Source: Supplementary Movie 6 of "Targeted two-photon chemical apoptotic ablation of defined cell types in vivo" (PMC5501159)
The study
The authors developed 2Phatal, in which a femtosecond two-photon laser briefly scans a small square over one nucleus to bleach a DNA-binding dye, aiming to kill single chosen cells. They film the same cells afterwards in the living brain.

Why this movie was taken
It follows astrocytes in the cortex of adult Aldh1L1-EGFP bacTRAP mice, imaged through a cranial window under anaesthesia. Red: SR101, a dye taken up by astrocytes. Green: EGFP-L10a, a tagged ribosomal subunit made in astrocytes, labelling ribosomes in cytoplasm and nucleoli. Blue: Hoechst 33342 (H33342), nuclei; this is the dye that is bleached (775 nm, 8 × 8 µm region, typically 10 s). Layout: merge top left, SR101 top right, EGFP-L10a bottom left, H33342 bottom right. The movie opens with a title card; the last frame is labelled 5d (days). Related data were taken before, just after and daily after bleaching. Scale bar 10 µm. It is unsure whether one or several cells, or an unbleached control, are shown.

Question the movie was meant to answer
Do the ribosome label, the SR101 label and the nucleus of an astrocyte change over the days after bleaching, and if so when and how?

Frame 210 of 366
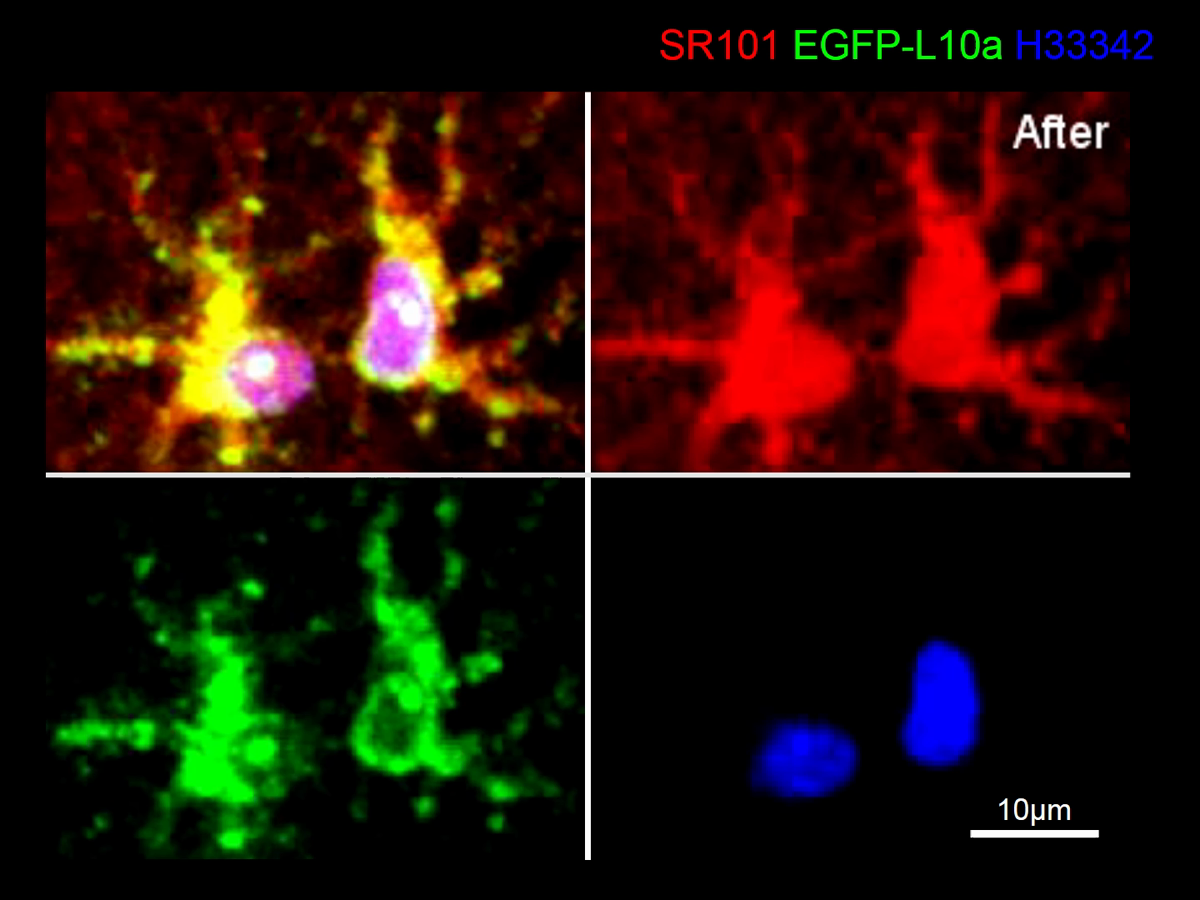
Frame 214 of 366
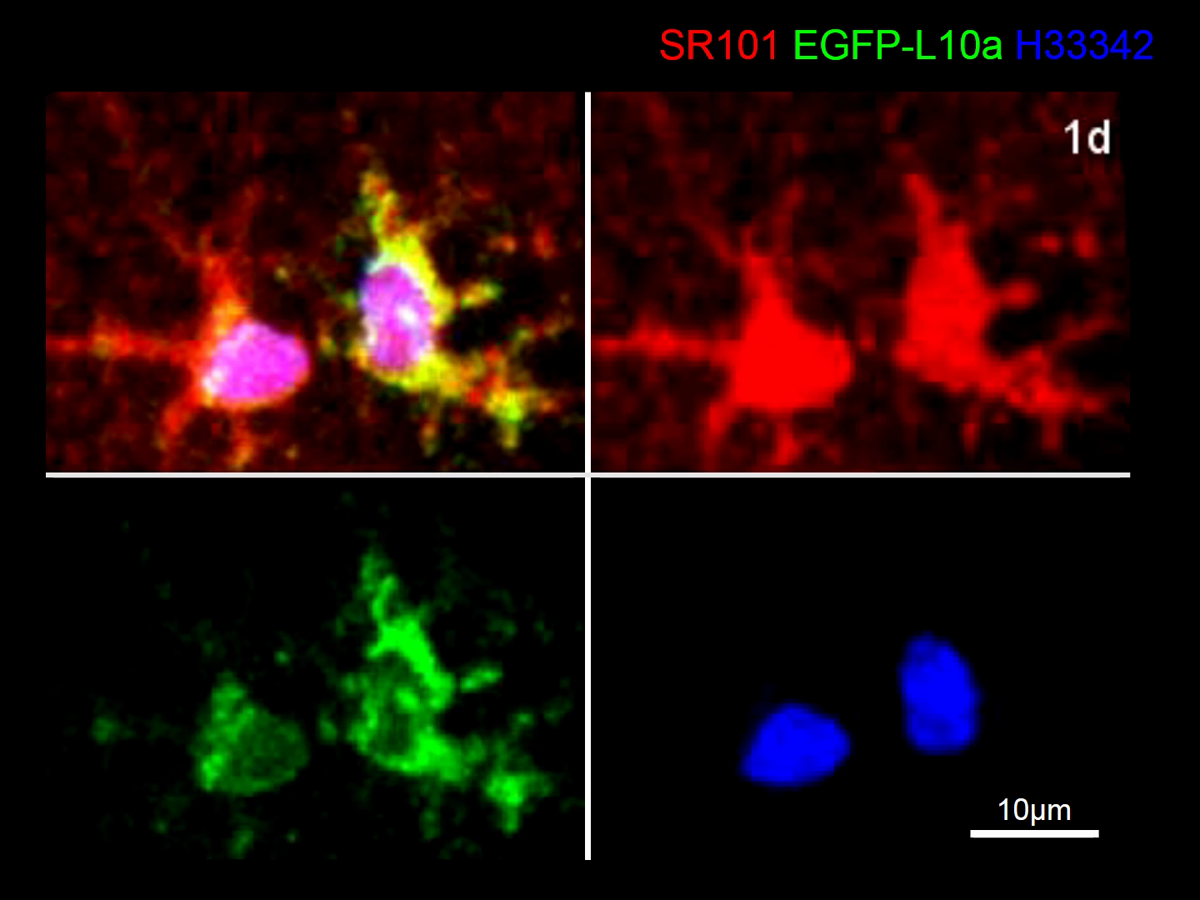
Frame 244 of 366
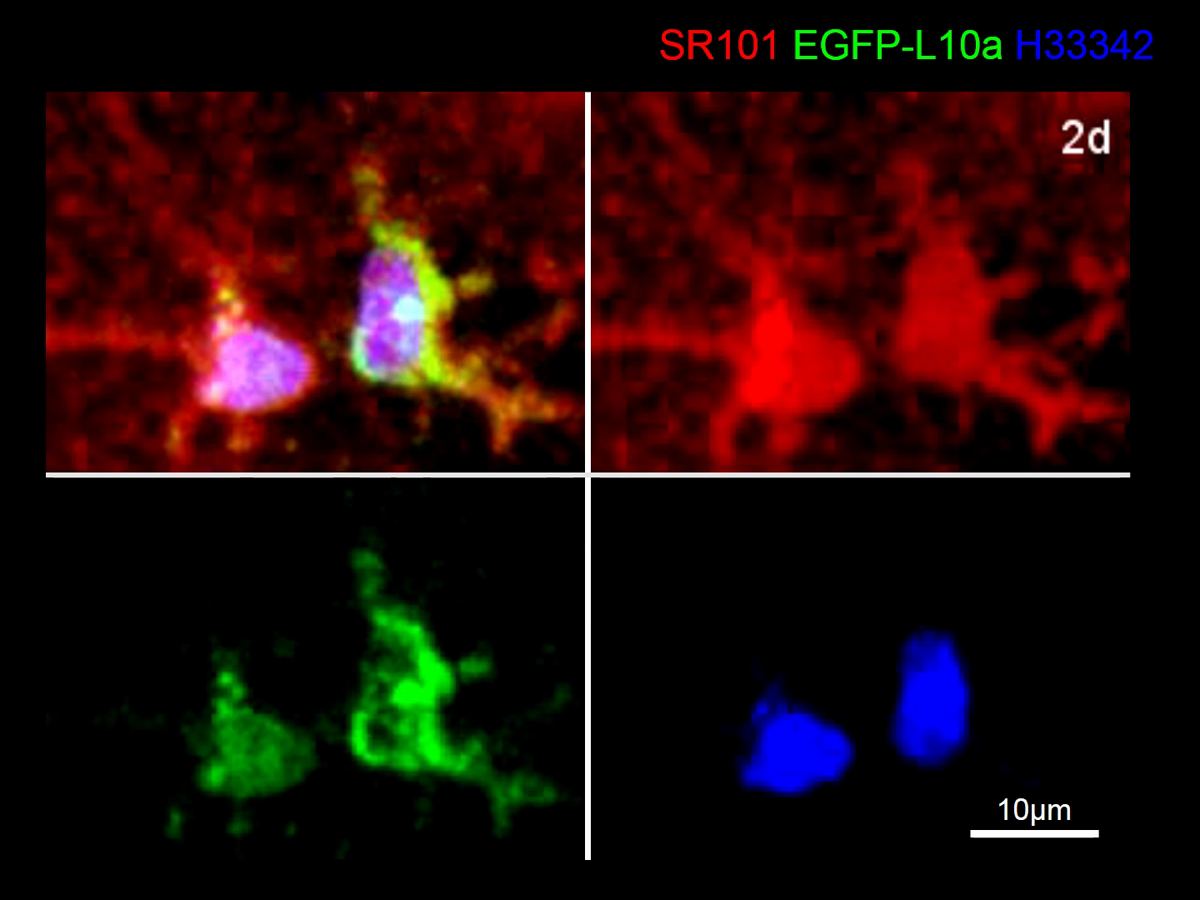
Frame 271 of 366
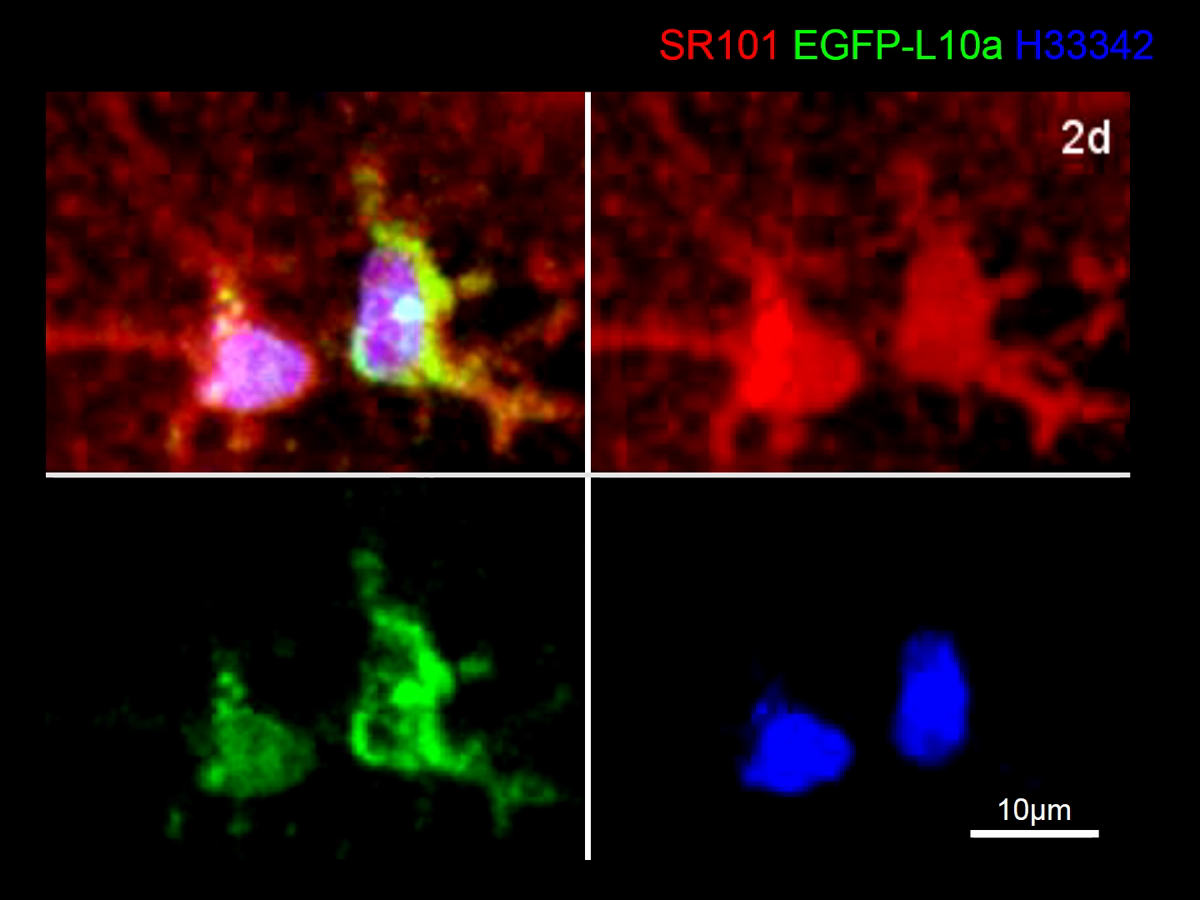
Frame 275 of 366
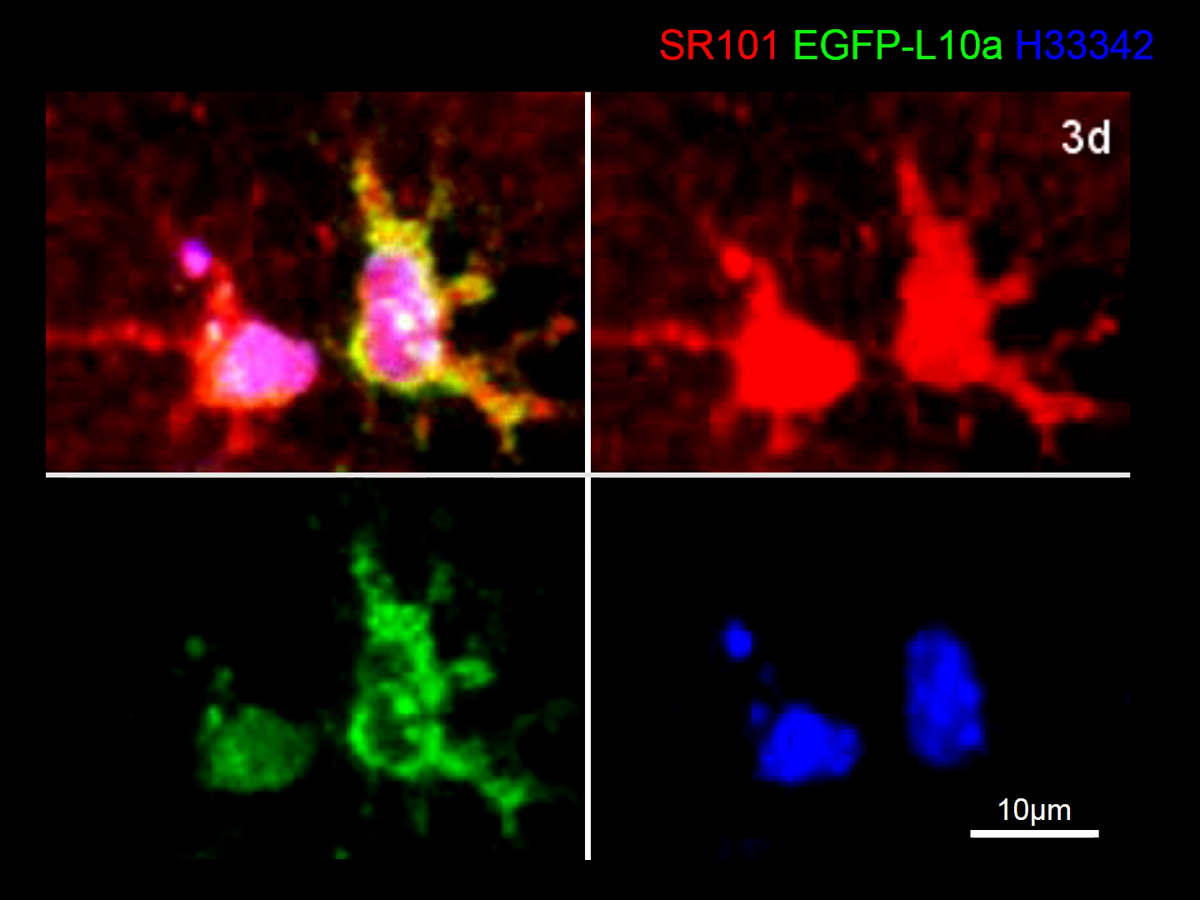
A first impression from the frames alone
Ribosome label disappears within a day, ahead of any structural failure. Seen: EGFP-L10a is still strong in the targeted soma and branches just after the scan. By day one it is much dimmer around the nucleus and nearly gone from the branches, while SR101 still fills those branches and the nucleus keeps its size. The neighbour keeps strong cytoplasmic label. Established: brain ribosomal proteins normally turn over in days, so stopping synthesis should not clear the label this fast. Inference: the cell actively destroys ribosomes (ribophagy, proteasome or RNase-driven disassembly) as an early step, long before it dies. Loss of EGFP fluorescence without ribosome loss, for example by acidification or protein damage, is the main alternative.

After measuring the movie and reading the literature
Ribosome tag fades early, as paper already reports
One day after its nucleus was laser-bleached, the one treated astrocyte in this movie had lost about four fifths of its glowing ribosome tag outside the nucleus while still looking largely intact, unlike its one untouched neighbour; the authors already report this, and whether the ribosomes themselves are destroyed is untested.

What is missing comes first: nothing in the movie or paper measures ribosomes other than one EGFP-tagged protein, and no cytosolic EGFP astrocyte is shown at day one. So the first reader's mechanism, active ribosome destruction, cannot be judged.

The observation itself is real, in one targeted cell of one and in no neighbour of one. The movie is a slide show of single sessions. Just after the scan the target's cytoplasm and branches still glow. A day later cytoplasmic signal has dropped from 135 to 28.5 grey levels while the neighbour goes from 110 to 125, and the target-to-neighbour ratio falls from about 1.25 to 0.20-0.24 at every threshold tried. With a fixed, registered branch mask, pixels still holding SR101 drop from 93 to 17 in the target and rise from 74 to 91 in the neighbour. The nucleus is not condensed at day one.

Several measurements narrow the wording. SR101 covers only 63% of the earlier branch area at day one, though the neighbour shows 52-56%, so this is session variation. Nuclear green is largely kept, at 0.64-0.87 of the neighbour from day one to three, so the label has not left the whole cell. Some green was already lost between Before and After, and the neighbour dips at day two. Black-level clipping exaggerates 'nearly gone'.

Faster removal of tagged L10a plus halted supply is my best reading, at about 0.5; destruction of whole ribosomes about 0.35. Simple loss of synthesis seems slow, since neurons lacking a Pol I factor kept 18S rRNA (PMC3823236), but glial nuclear-envelope ribosomal proteins turn over faster (PMC6185916). General dimming is less likely because mitochondrial label persisted in one other bleached astrocyte.

This is the source paper's own result. The text, the movie legend, Fig 8e-g and Supp Fig 6e report it, and Fig 8f is this same pair. Across 12 bleached cells the nuclear-to-cytoplasmic ratio gives P=0.0615 at day one and is significant only from day two, so 'within a day' should be claimed for individual cells, not the group. A reviewer asked for confirmation by another method; the authors declined and softened the claim.

What remains is slight: the nucleolar spot is gone at day one in two of two cells where it can be seen, not discussed in the passages read and not tested. The finding is already reported and scores low.

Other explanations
1. Synthesis stops and ordinary turnover clears the label (about 0.2 as sole cause). For: the target is DNA; the nucleolar spot goes (1 of 1 here, 1 of 1 in Supp Fig 6e). Against: removing the Pol I factor TIF-IA from hippocampal neurons left mature 18S rRNA not significantly changed (p=0.58) although nucleolar TIF-IA was lost (PMC3823236). But these are neurons, and ribosomal proteins at the glial nuclear envelope are shorter-lived than in neurons (PMC6185916); astrocyte L10a lifetime was not found.
2. EGFP dims without protein loss (acidification, oxidation) (about 0.17). For: no direct ribosome measure. Against: nuclear EGFP at 0.64-0.87 of the neighbour; mitochondrial label kept in one other cell. Not excluded: cytosolic-EGFP astrocytes are shown only before and at 4d (Supp Fig 6c).
3. Photobleaching by the scan or re-imaging (about 0.05). For: total EGFP 5780 to 4380 Before to After. Against: branches still bright After, then fall.
4. Gain, focus or display (about 0.03). For: session variation in SR101 mask and the neighbour's 2d dip. Against: neighbour EGFP unchanged or higher at 1d in the same field.
5. Leak through a failing membrane (about 0.05). Against: SR101 soma kept to 4d. SR101 may be re-applied or re-taken up, so this is not a strict leak test (inference).

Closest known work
Nearest: PMC5501159 (opened): same movie, same cell pair, same reading, with more cells (n=12); it does not name ribophagy, proteasome or RNase. Left as new by the finding: nothing in observation; only the list of candidate machineries, untested.
PMC4765116 (opened, passages): rRNA disruption in drug-treated tumour lines, caspase-3 dependent and concurrent with apoptosis, not ahead of it; not brain, not live imaging.
PMC6952998 (opened, passages): review, stress-induced autophagic ribosome decay; not astrocytes.
PMC3823236 (opened, passages): Pol I factor loss in neurons without significant 18S rRNA change.
PMC6185916 (opened, passages): ribosomal proteins at the nuclear envelope shorter-lived in glia than in neurons.
PMC8072393, PMC11103720 (not opened, openings only). No later paper testing this was found in 10 searches, which cover only part of the literature.

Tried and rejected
Loss explained by SR101 branch retraction at 1d: rejected; in pixels still SR101-positive EGFP falls 93 to 17, neighbour 74 to 91, and SR101 coverage falls no more than the neighbour's. Drift/focus: neighbour sharpness and registration stable to 3d. Global gain: neighbour EGFP steady at 1d, though it dips at 2d. Scan bleaching: contributes at most part, branches still bright After. Hoechst bleed as the residual nuclear green: weakly tested, target green-blue correlation -0.23 to 0.20 at 1d-4d, not excluded. Other movies: YFP neurons keep YFP in a rounded soma and bodies at day 1, GCaMP6s bright at 6 h; neurons in overt death, not matched controls. One search was refused because the quota was spent.

